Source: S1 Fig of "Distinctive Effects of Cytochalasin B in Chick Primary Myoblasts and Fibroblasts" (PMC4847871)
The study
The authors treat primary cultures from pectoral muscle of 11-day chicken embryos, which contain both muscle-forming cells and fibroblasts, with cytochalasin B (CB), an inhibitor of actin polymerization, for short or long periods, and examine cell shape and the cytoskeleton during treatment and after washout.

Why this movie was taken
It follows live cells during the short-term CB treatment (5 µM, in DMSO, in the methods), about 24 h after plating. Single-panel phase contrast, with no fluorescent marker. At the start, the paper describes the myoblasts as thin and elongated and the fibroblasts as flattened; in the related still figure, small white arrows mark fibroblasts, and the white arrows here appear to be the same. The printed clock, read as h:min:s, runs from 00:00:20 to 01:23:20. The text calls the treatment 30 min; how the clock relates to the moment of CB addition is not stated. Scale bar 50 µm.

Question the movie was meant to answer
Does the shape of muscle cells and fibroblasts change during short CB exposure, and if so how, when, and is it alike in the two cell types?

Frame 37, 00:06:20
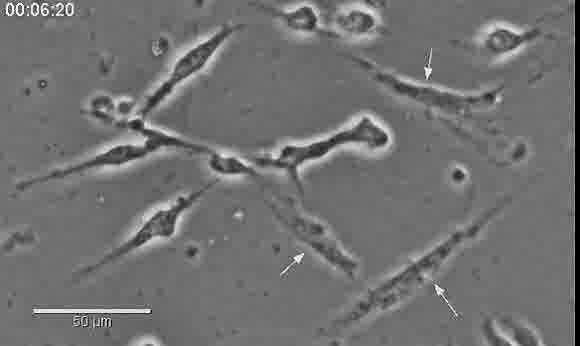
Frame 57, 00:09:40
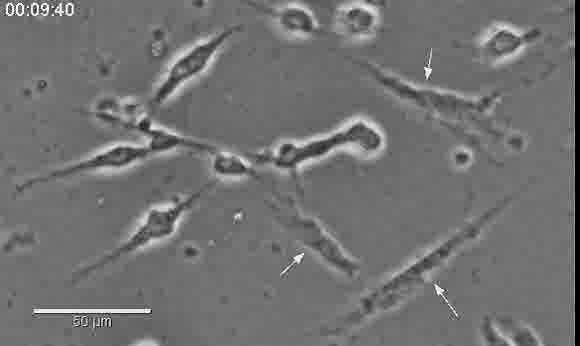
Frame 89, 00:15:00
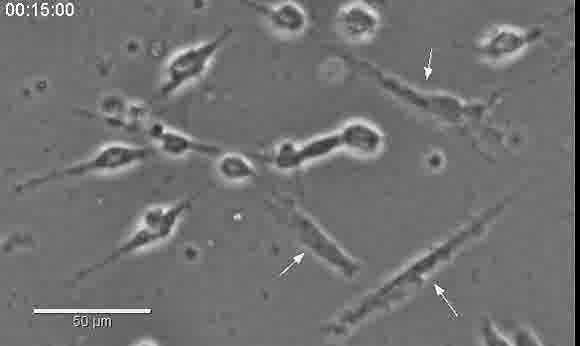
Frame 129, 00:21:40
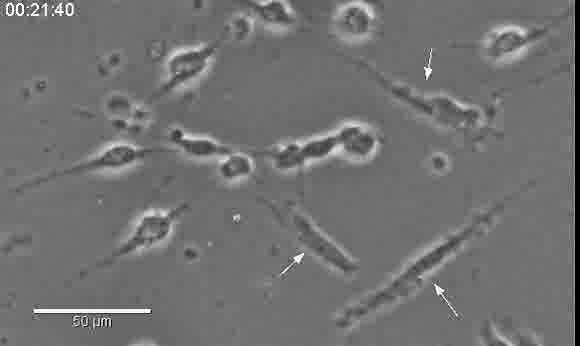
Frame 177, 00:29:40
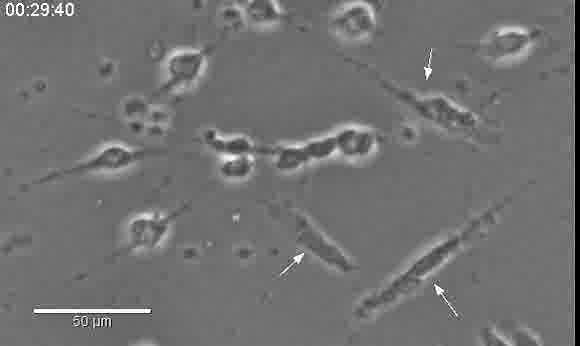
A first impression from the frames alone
Cell body slides inside a tube of nearly constant total length, with the trailing strand lengthening as the leading process shortens. Seen: the knob forms at the branch point about 25 µm from the old far tip. By about 42-52 min the traceable strand behind it is about 75-85 µm, while the far tip has barely moved and the process ahead has shortened until the body lies against the free-end cell. From the sheets, tip-to-front distance stays roughly 85-95 µm throughout. So this is not only a process that emptied and stayed extended: new trailing thread appears as fast as leading process disappears, and no lamellipodium is visible at either end. Inference: the body moves within its own shaft, resembling somal translocation or nucleokinesis in neurons, at about 1.3 then 2 µm per minute with actin assembly presumably inhibited. Residual myosin, microtubule motors or membrane-tension imbalance could drive it. The trace is not continuous in every frame, so part of the strand could belong to another cell.

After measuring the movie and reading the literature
Drug-treated muscle cell drawn to its neighbour
Under an actin-blocking drug, one muscle cell in a chain drew in its rear and moved about 50 micrometres to the neighbouring cell while a thin thread stayed stuck at its old tip; this fits ordinary drug-induced retraction, and nothing in the film requires a cell body travelling inside its own tube.

The tests that would settle the cause are missing: there is no label for membrane, nucleus, microtubules or myosin, no vehicle-control film, and the event happens once. One of five tracked myoblasts in one film makes the move; the other four shift only 2.4-4.3 µm over frames 65-177, against 32 µm for this one.

What is seen: the cell at the left junction of the chain forms a dark knob at its rear and moves until it lies against the free-end group. The body travels about 49 µm and the knob about 53 µm by frame 239, at 1 to 1.8 µm/min before frame 178. The tip-to-knob distance grows from 31 to 81 µm while the body-to-front distance falls from 50 to about 5 µm.

Two parts of the first report need correcting. First, between frames 178 and 179 the clock advances 20 s but the cell jumps about 11 µm and the contrast changes. Some six minutes are probably missing, so rates across that point are invalid. Second, the constant total length is only geometry. Measured directly, the front edge stays at x 275-280 in 12 of 12 samples and the old tip at x 72 in 10 of 11. Anything moving between two fixed ends would give the same sum.

Retraction is the simplest reading. Knob and body travel 11-13 µm apart until frame 199, so the thick cell's rear edge moves with the body, and the late thread lies close to the straight line from tip to knob instead of the old shaft. At least two of the four other tracked myoblasts become compact with thin threads left. The paper's Fig 1 and Fig 2 show 30-minute-treated fibroblasts as compact bodies with thin tails.

Some measurements speak against my reading. The thread near the knob is unresolved in much of frames 96-176, so another cell may contribute. The four other bodies did not travel, so rounding alone does not explain the distance; a pull through the neighbour contact is a guess. A debris clump kept 0.41-0.45 of the tip-to-knob distance up to frame 181, as on an evenly stretching thread, but later drifted from 0.36 to 0.52 and tracked the knob poorly once the trend was removed. I dropped it as support. Soma translocation is therefore unsupported, though not excluded.

The paper reports rounding with thin extensions, and Fig 8E shows this cell before and after the move without comment. Rounding HeLa cells also leave retraction fibres. What remains new is a measured displacement of one cell.

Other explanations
1. Somal translocation/nucleokinesis in its own tube (reader): about 0.13. For: 1 body moves about 49 µm and the front process shortens about as fast as the rear strand grows; speed not explained by rounding alone. Against: the constant length is two fixed ends and does not discriminate; the rear edge moves with the body; the strand leaves the original shaft line. Nucleus and microtubules unlabelled, so not excluded. 
2. Strand partly from another cell sharing the junction: about 0.12. For: no continuous trace in frames 96-176. Against: late strand nearly collinear from tip to knob; left spindle's thread is separate at y~150. 
3. Drift or artefact as the cause of the move: about 0.02; four other bodies and static objects do not follow. The splice is an artefact of timing and accounts for about 11 of 53 µm appearing in one step. 
4. Washout or medium change at clock 30:00 driving later motion: only frames after 178; legend and Methods mention none; most travel is earlier.

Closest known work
Nearest: PMC4847871 (source, opened) reports rounding with thin extensions and films this event. Left as new: measured displacement of one cell between two fixed ends. 
PMC10165398 (opened, passages): HeLa cells rounding after partial adhesion loss leave retraction fibres; actin and ROCK have roles; fibre tips slip with Accutase and stay put in mitosis. Same: compaction with threads left. Differs: enzyme, cell type, no long move to a neighbour. 
PMC3522601 (opened, passages): Schwann cells with a cytochalasin D or latrunculin gradient at the front; leading process collapses, soma slows, a minority reverse. Same: bipolar cell, actin drug, process retraction. Differs: local gradient, crawling cell. 
PMC11790904 (opened, keyword passages): myosin II and membrane tension in neuronal soma translocation; mechanism analogy only. 
PMC9786993 (abstract only): retraction fibres of migrating cells. 
Ten searches found no match for this exact event; weak evidence of absence.

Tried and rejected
Uniformly stretching thread read from the clump: fits frames 61-181, fails after (fraction 0.36 to 0.52; correlation 0.22/0.42 after quadratic detrending), so no longer used as support. Straight-line kymograph and unrestricted ridge search: dominated by halo and compression blocks, replaced by a test with parallel controls. Template tracking of the knob lagged. Energy-peak tracking hopped between cells, discarded. Threshold tracking of the cluster's extent was unstable, replaced by steepest-edge measurement of its left side. The dark centre of the cluster's left cell moves x 287 to 300 while its edge stays: the front edge is fixed, the cell behind it is not.

